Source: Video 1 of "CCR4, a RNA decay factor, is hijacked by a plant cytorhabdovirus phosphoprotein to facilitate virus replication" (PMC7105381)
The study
The authors study barley yellow striate mosaic virus (BYSMV), a plant cytorhabdovirus spread by planthoppers. They test whether its phosphoprotein (P) associates with the host mRNA deadenylase CCR4, and what CCR4 does in infection.

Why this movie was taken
It is part of the live-cell tests of P and barley CCR4. Nicotiana benthamiana leaves were infiltrated with Agrobacterium to express P fused to the N-terminal half of YFP (YN-P) and CCR4 fused to the C-terminal half (YC-CCR4); no drug treatment is mentioned. In this assay (BiFC), YFP fluorescence, shown green, can form where the two fusions come together. The grey channel is not explained; it shows the outlines of leaf epidermal cells. Single panel, laser scanning confocal microscope, three days after infiltration. The printed clock runs from 0 to 3 min 15 s, about 2.3 s per frame if evenly spaced (the methods give 3 s per frame for videos in general). Scale bar 50 µm.

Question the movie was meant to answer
How is the BiFC signal distributed in the epidermal cells, and does its position change or stay the same over about three minutes?

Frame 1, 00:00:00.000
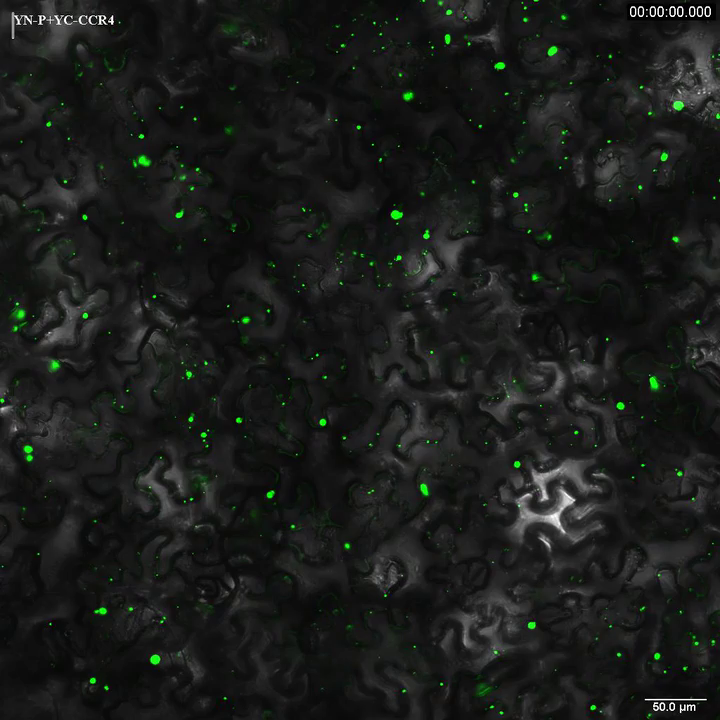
These are pavement cells of a living *Nicotiana benthamiana* leaf, their lobed walls interlocking. In such cells a central vacuole presses the cytoplasm into a thin layer under the wall, crossed by strands where actin and myosin drive streaming. The cells are making two foreign proteins. BYSMV P is normally the cofactor of the viral polymerase. Barley CCR4 normally shortens mRNA poly(A) tails, and in other eukaryotes is often found in cytoplasmic RNA granules such as P-bodies. YFP rebuilds only where the two fusions come close, and because that joining is largely irreversible, the signal tracks where complexes sit and travel, not rapid binding and release. The movie asks whether they stay put.

At the start, P–CCR4 complexes are already concentrated in discrete bodies across many cells, from specks of a micrometre or two to bodies of roughly 5–10 µm. Little signal is diffuse; a faint line follows the lobed margin of a few cells, probably a dilute pool in the cortical cytoplasm. The size range would fit small granules that grow or fuse, but one frame cannot show that. Without a marker, I cannot call them P-bodies or viral inclusions, nor exclude that some of the largest are nuclei.

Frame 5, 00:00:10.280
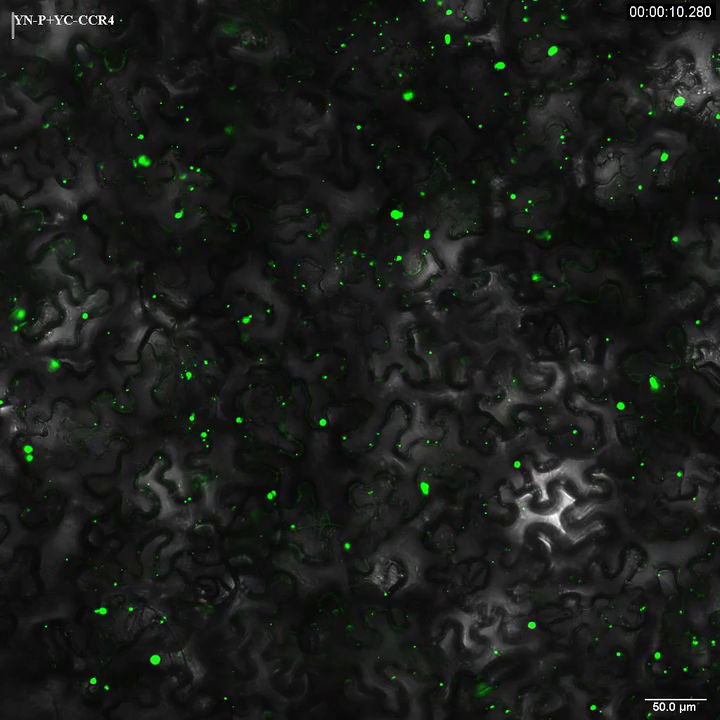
Within ten seconds, P–CCR4 bodies are already behaving in two ways: most stay anchored while a minority shift. The cell walls stay in place, so the moving bodies are travelling inside living cytoplasm rather than drifting with the leaf. In one cell, a large round body of about 8 µm has moved roughly 4 µm. In another, a body of a few micrometres has shifted 2–3 µm, and the small pair beside it has rearranged. These net shifts average 0.2–0.4 µm/s, a lower limit because a granule may pause or double back.

Actin-dependent streaming is the likely mover. In this study's companion movies of the same two fusions, bodies in solvent-treated cells typically moved about 0.2 µm/s, while under latrunculin B, which disrupts actin, they hardly moved (about 0.01 µm/s). Bodies that stay put here are probably held in quiet cortical cytoplasm or tethered. Some specks fade or appear, most simply by crossing the focal plane. Near two larger bodies a smaller one now sits close by, but I cannot tell approach from separation, and nothing shows fusion. Movement does not settle identity, since nuclei can move too.

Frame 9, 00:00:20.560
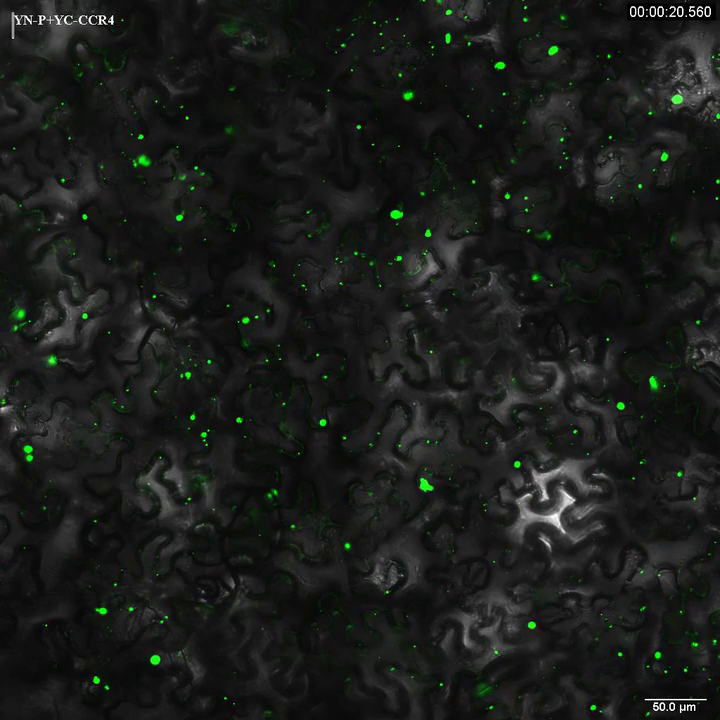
P–CCR4 bodies continue to show the same split: most hold their place against the walls while a few are carried along. A large round body of about 8 µm has shifted 2–3 µm, and several smaller ones have moved roughly 2.5–5 µm. Net speeds again come to about 0.25–0.45 µm/s, consistent with streaming cytoplasm pulling some bodies while neighbours stay caught or tethered. A body in another cell has dimmed to a blur in place, most simply because it moved in depth; ten seconds is short for disassembly.

Contacts between bodies are changing too. The two larger bodies that each had a small companion now look rounded and single. The small ones may have fused with them, passed above or below, or moved away. Elsewhere, a compact elongated body has become broader and lobed, and its total signal has risen by about 40%. Regrouping or deformation alone would not add signal, so more material has come into the imaged plane, either granules joining it or a part of it rising from another depth. None of this yet demonstrates coalescence.

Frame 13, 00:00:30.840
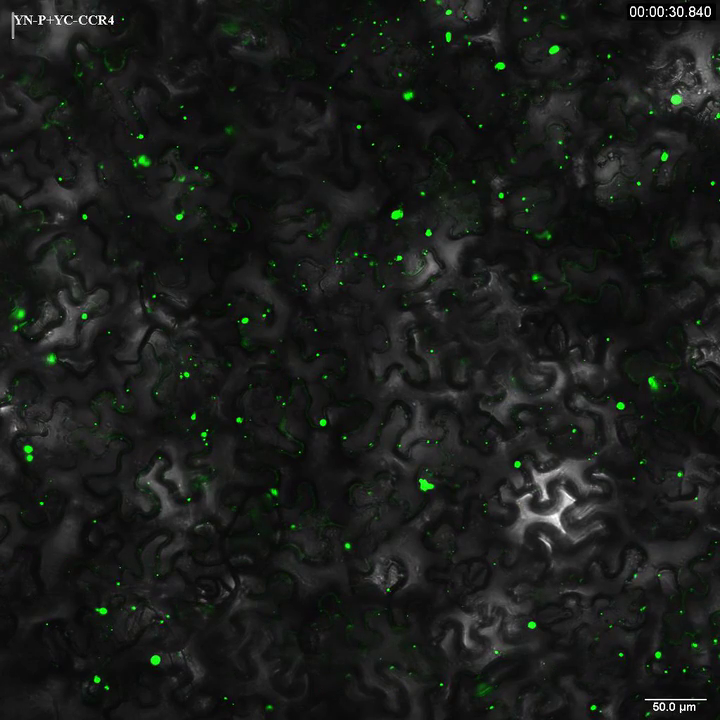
P–CCR4 bodies are still mostly holding position, and the mobile minority gives a clear case of a small granule leaving a large one. Beside an almost stationary body of about 5 µm, a small granule has moved roughly 6 µm away, toward another small granule. Elsewhere, bodies of a few micrometres have shifted about 4–5 µm. Net speeds of about 0.4–0.6 µm/s still fit streaming cytoplasm or myosin-driven transport, and neighbours moving so differently suggest local tethering rather than uniform flow.

Contact is not leading to quick merging here. Two adjoining bodies near one edge of the field remain a distinct pair, and the lobed body keeps its lobes. Granules of GFP-tagged BYSMV P alone are reported to be liquid-like, to fuse, and to ride the ER and actin network (PMC8887900). If these bodies resemble them, slow merging could mean that the pair is held apart, lies at different depths, or is stiffened by CCR4 or by the irreversible YFP link. One blurred body has become sharper and brighter with little displacement, most simply by moving into focus rather than by new assembly.

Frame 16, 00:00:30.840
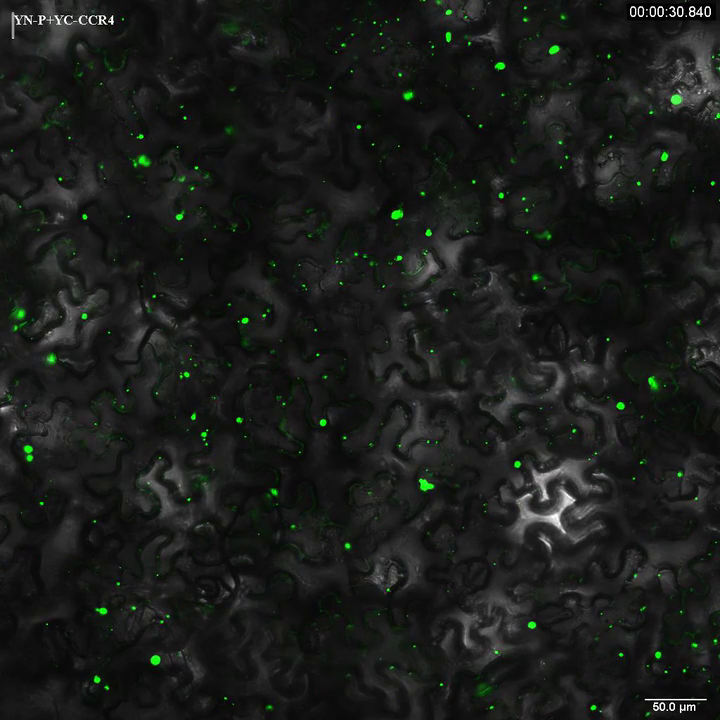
The P–CCR4 bodies give no new information here, because no biological time has passed: the printed clock is still at 30.84 s, and every granule, including the specks that had been moving, is exactly where it was. Living cytoplasm would not stop streaming everywhere at once, so this is a repeated image rather than a pause in transport or a sudden tethering of the mobile bodies.

The unchanged pair of adjoining bodies and the lobed body therefore add nothing to the case for slow, gel-like material. Speeds have to be worked out from the printed clock, not from the number of frames, and the earlier estimates, which used clock times, still stand. Whether the mobile granules keep travelling, or the neighbouring bodies merge, can only be judged once the clock advances.

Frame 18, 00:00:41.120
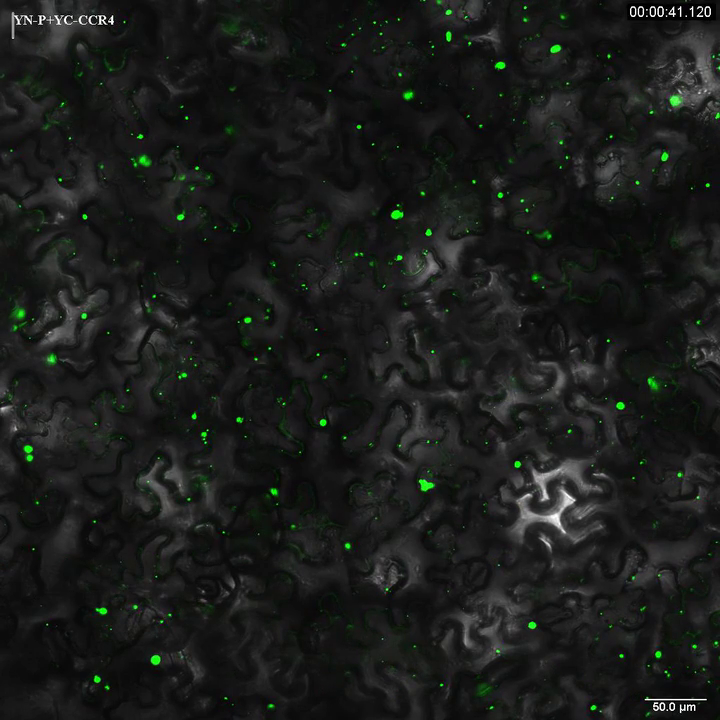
With the clock running again, P–CCR4 bodies resume their slow travel, and most still hold their place. A body of a few micrometres has moved about 2 µm with a small granule now close against it. Isolated granules in other cells have moved roughly 4 µm, or about 0.4 µm/s net, while near neighbours barely shifted. That still fits streaming or myosin-driven transport acting locally, with the other bodies probably tethered or lying in quiet cortical cytoplasm. One bright speck has gone and others have appeared, more likely by crossing the focal plane or by transport than by assembly or loss. A large round body now looks ragged and less sharp; a change in depth or shape could explain that.

The adjoining pair stays two bodies through ten more seconds of real time, and a small cluster of granules elsewhere stays grouped without merging. This modestly supports slow-coalescing material, or bodies held apart or at different depths.

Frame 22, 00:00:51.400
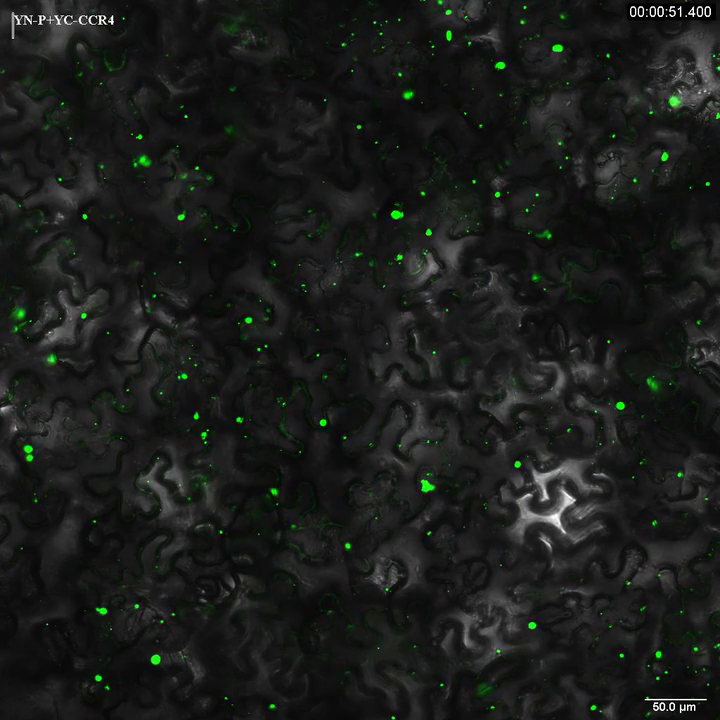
P–CCR4 bodies keep their overall pattern, while a small mobile set travels and one large body changes shape. Several round bodies of roughly 5–8 µm hardly move, so the complexes persist in the same places as small granules pass through nearby cytoplasm. One small granule along a cell margin appears to have moved about 5 µm, and another about 7 µm if it is the same granule, or net 0.5–0.7 µm/s. That still suits streaming or myosin-driven transport.

The lobed body has stayed in place but redistributed its outline, with one lobe drawn in and another more prominent. It could be a cluster of granules shifting against one another, or a soft body deformed or turned by flow; it has not rounded up as a very fluid droplet probably would. The adjoining pair also remains two. An elongated body about 12 µm long has dimmed by roughly a sixth without moving, while a round body nearby stayed just as bright. That rules out even bleaching as the main cause and suits slow sinking out of focus.

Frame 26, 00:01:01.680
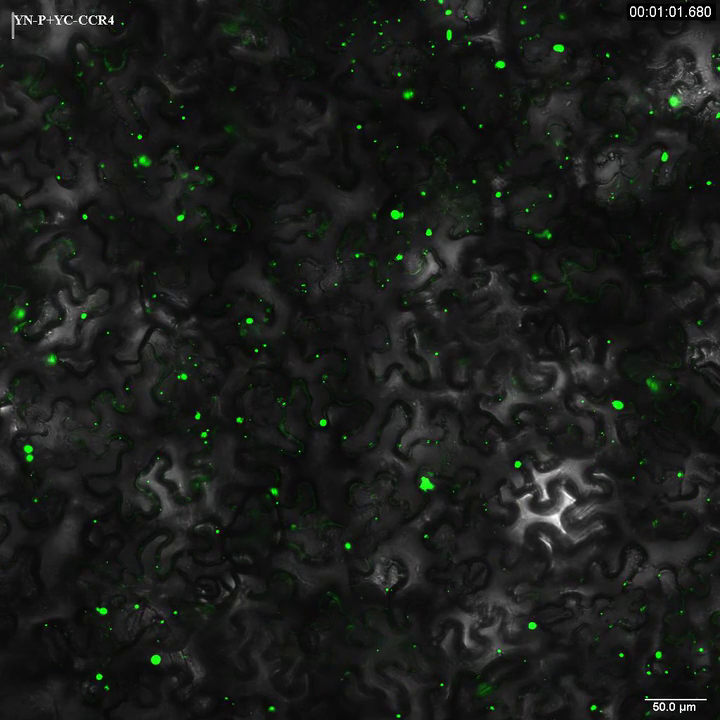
P–CCR4 complexes stay packaged in the same long-lived bodies, but one of the large ones has abruptly become longer. A round body of about 7 µm is now an oval roughly 10–11 µm long. Its original footprint is still filled, new signal has appeared along one side, and its total signal is about a quarter higher, so its centre has shifted about 2 µm largely because it grew on that side. Stretching a body of fixed content does not explain this well. A granule touching or overlying it would, as would a flattened body turning so that more of it lies in the imaged plane.

The lobed body has again rearranged its outline almost in place, while the adjoining pair remains two after a full minute, which further argues against rapid, liquid-like merging of that pair. Several large bodies barely move, yet small granules elsewhere have travelled about 3–5 µm (net 0.3–0.5 µm/s), still consistent with local streaming or myosin-driven transport.

New positions appear only about every ten seconds, so faster or reversed movements between them would be missed.

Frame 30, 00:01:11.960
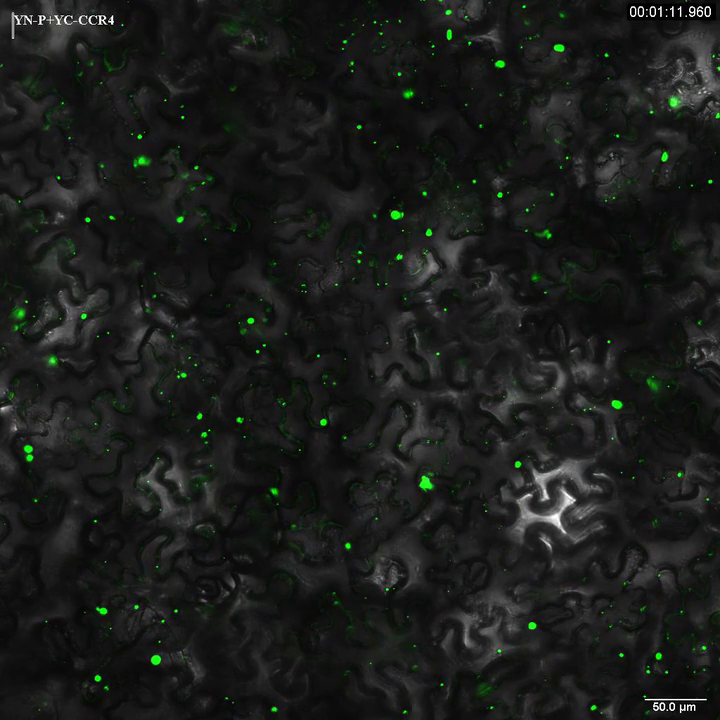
P–CCR4 transport continues at much the same level, with most bodies anchored and a few carried locally. A body a few micrometres across and several small granules in separate cells have moved about 2–3 µm, or 0.2–0.3 µm/s net. Near the edge of the field a small granule has gone about 6 µm, in the same general direction as its previous step, so it appears to be on a sustained run of about 0.6 µm/s. Near neighbours of these movers barely shift, so transport still looks local.

Next to one of the movers, a faint granule has become bright almost in place. Elsewhere a small body has vanished and another has appeared. Movement in depth explains these more simply than assembly or loss within ten seconds. A body of about 5 µm, with small granules around it, now looks smaller; it may have shifted in depth or shed a granule, which I cannot distinguish.

The adjoining pair remains two, the lobed body keeps its irregular outline, and no elongated large body has clearly rounded up. That continues to suit clusters or viscous material, without proving either.

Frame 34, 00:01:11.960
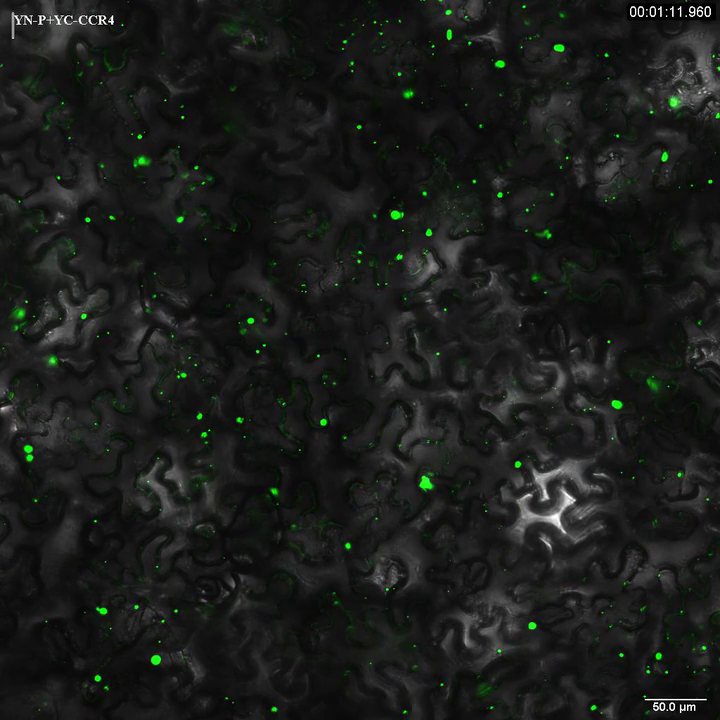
The P–CCR4 bodies show no biological change here, because the clock has not moved from 1 min 11.96 s and even the small granules that had been travelling sit exactly where they were. As with the earlier repeat, this is the same image held rather than streaming that has stopped or granules that have become tethered.

The hold should not be added to the ten seconds just described: those speeds were measured over real clock time and stand, but they have not been extended. Nor does the unchanged outline of the lobed body, or the adjoining pair still being two, add evidence for viscous or clustered material. Whether the granule on a sustained run near the edge of the field keeps going or stops can be judged only when the clock advances.

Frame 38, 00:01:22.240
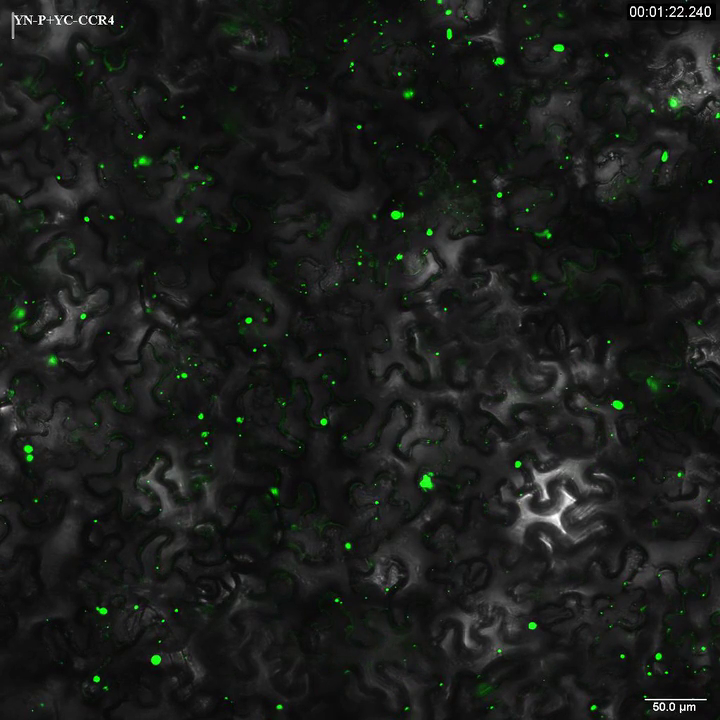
P–CCR4 bodies remain mostly anchored while transport carries on locally. A body a few micrometres across has moved about 4 µm, or 0.4 µm/s net, while another somewhat larger body and several small granules in other cells have moved only about 1–3 µm. Such differences look like local variation in streaming or myosin-driven transport, or pauses by individual bodies. Most large bodies stay within a micrometre or so of their earlier positions, probably tethered or sitting in slow cortical cytoplasm.

The lobed body has gained a lobe. A faint granule lying just beside it has brightened and is now continuous with it, so the whole measures about 16 µm. This may be a granule docking onto a cluster, or the two lying at nearby depths and coming into focus together. Either way the join is a narrow neck, and the body has not rounded up.

In a few cells a granule has become bright where there was little or no signal before. Arrival from another depth explains this more simply than assembly within ten seconds. The adjoining pair is still two bodies, though a difference in depth could still explain that.

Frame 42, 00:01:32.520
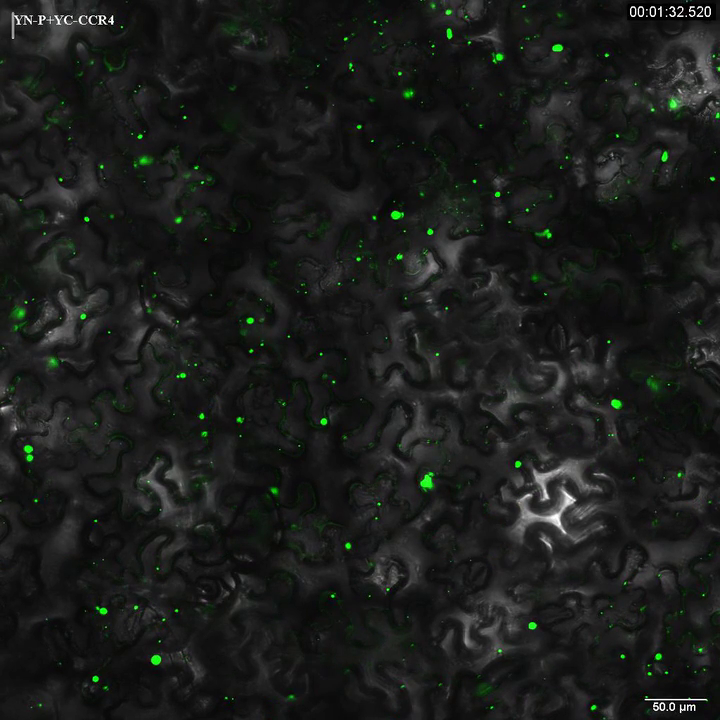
P–CCR4 bodies remain long-lived, with most anchored and a few carried locally. One body of a few micrometres and several small granules in separate cells have moved about 3–4 µm, or 0.3–0.4 µm/s net, while most large bodies shifted 2 µm or less. Transport has therefore not run down after a minute and a half, still consistent with streaming or myosin-driven movement past bodies that are probably tethered or in slow cortical cytoplasm.

A granule beside a stationary body has dimmed sharply in place while its neighbour stayed bright. Sinking out of focus explains this more simply than disassembly, since general bleaching would have dimmed both.

One large oval body, long stationary, has moved about 3 µm and its main part now looks rounder, with small granules beside it on one side. Separation of granules that had overlapped it would do this, as would a soft body relaxing or a flattened one turning. It has also dimmed, so depth is changing too. The body that lengthened at about one minute is still oval. The adjoining pair stays two, and the lobed body keeps its lobes, so contact is still not producing complete merging.

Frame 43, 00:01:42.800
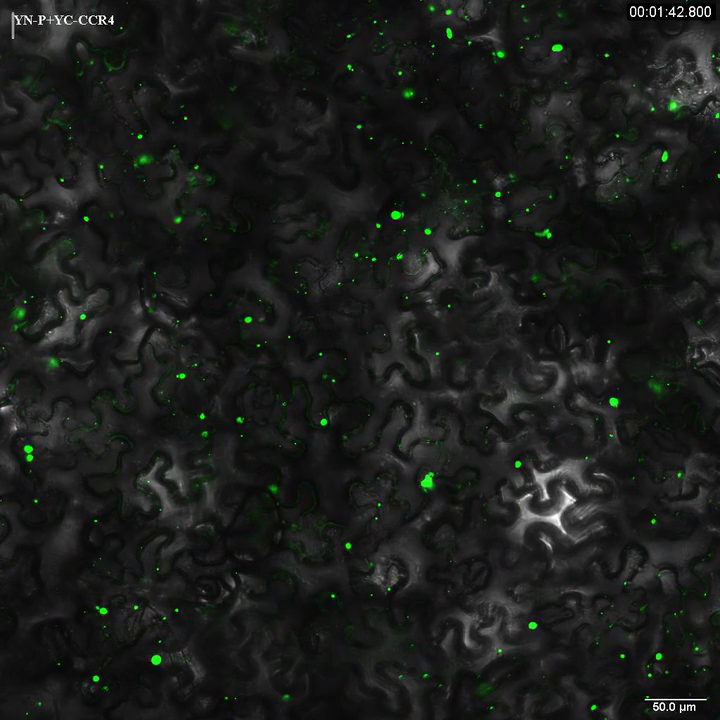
P–CCR4 bodies still sort into an anchored majority and a mobile few, and small granules are now outpacing large bodies in the same neighbourhood. Near a large body that stayed put, a granule of a few micrometres lies about 7 µm from its previous place, roughly 0.7 µm/s net if it is the same one. That suits streaming or myosin-driven transport past a tethered body. Small granules nearby have regrouped into a loose row without merging, while several larger bodies shifted only 1–2 µm.

The large body that had lengthened to about 10 µm has shifted about 2 µm and become shorter, near 9 by 8 µm, while its total signal fell by about a tenth. A soft body relaxing would round up like this, but losing signal suggests that a granule left it or that it turned in depth. An elongated body keeps its tail, and the lobed body and adjoining pair are essentially unchanged. One body has dimmed in place and a granule has appeared in another cell, more simply through focus or transport than loss or assembly.

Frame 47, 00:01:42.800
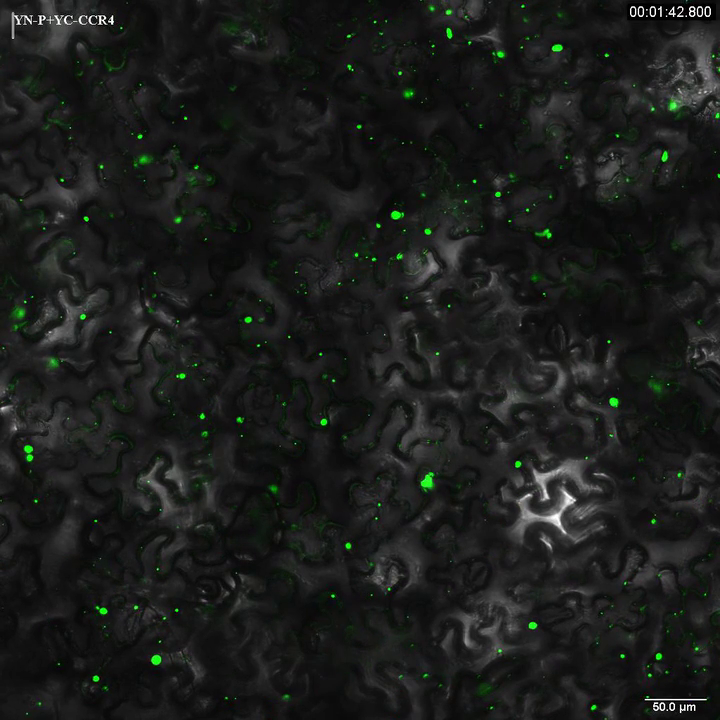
The P–CCR4 bodies tell us nothing new about their behaviour here, because the clock still reads 1 min 42.80 s and no biological time has passed. Even the small granules that had just outpaced a neighbouring large body are exactly where they were. As in the two earlier repeats, the same image is being held; streaming has not halted and the mobile granules have not become tethered.

The persistence of the adjoining pair, the lobed body and the loose row of granules therefore adds no support for slow-merging material. The fast step of about 0.7 µm/s also remains a single ten-second measurement that depends on having matched the right granule. Whether that granule keeps moving past its anchored neighbour, and whether the row merges or disperses, needs the next advance of the clock.

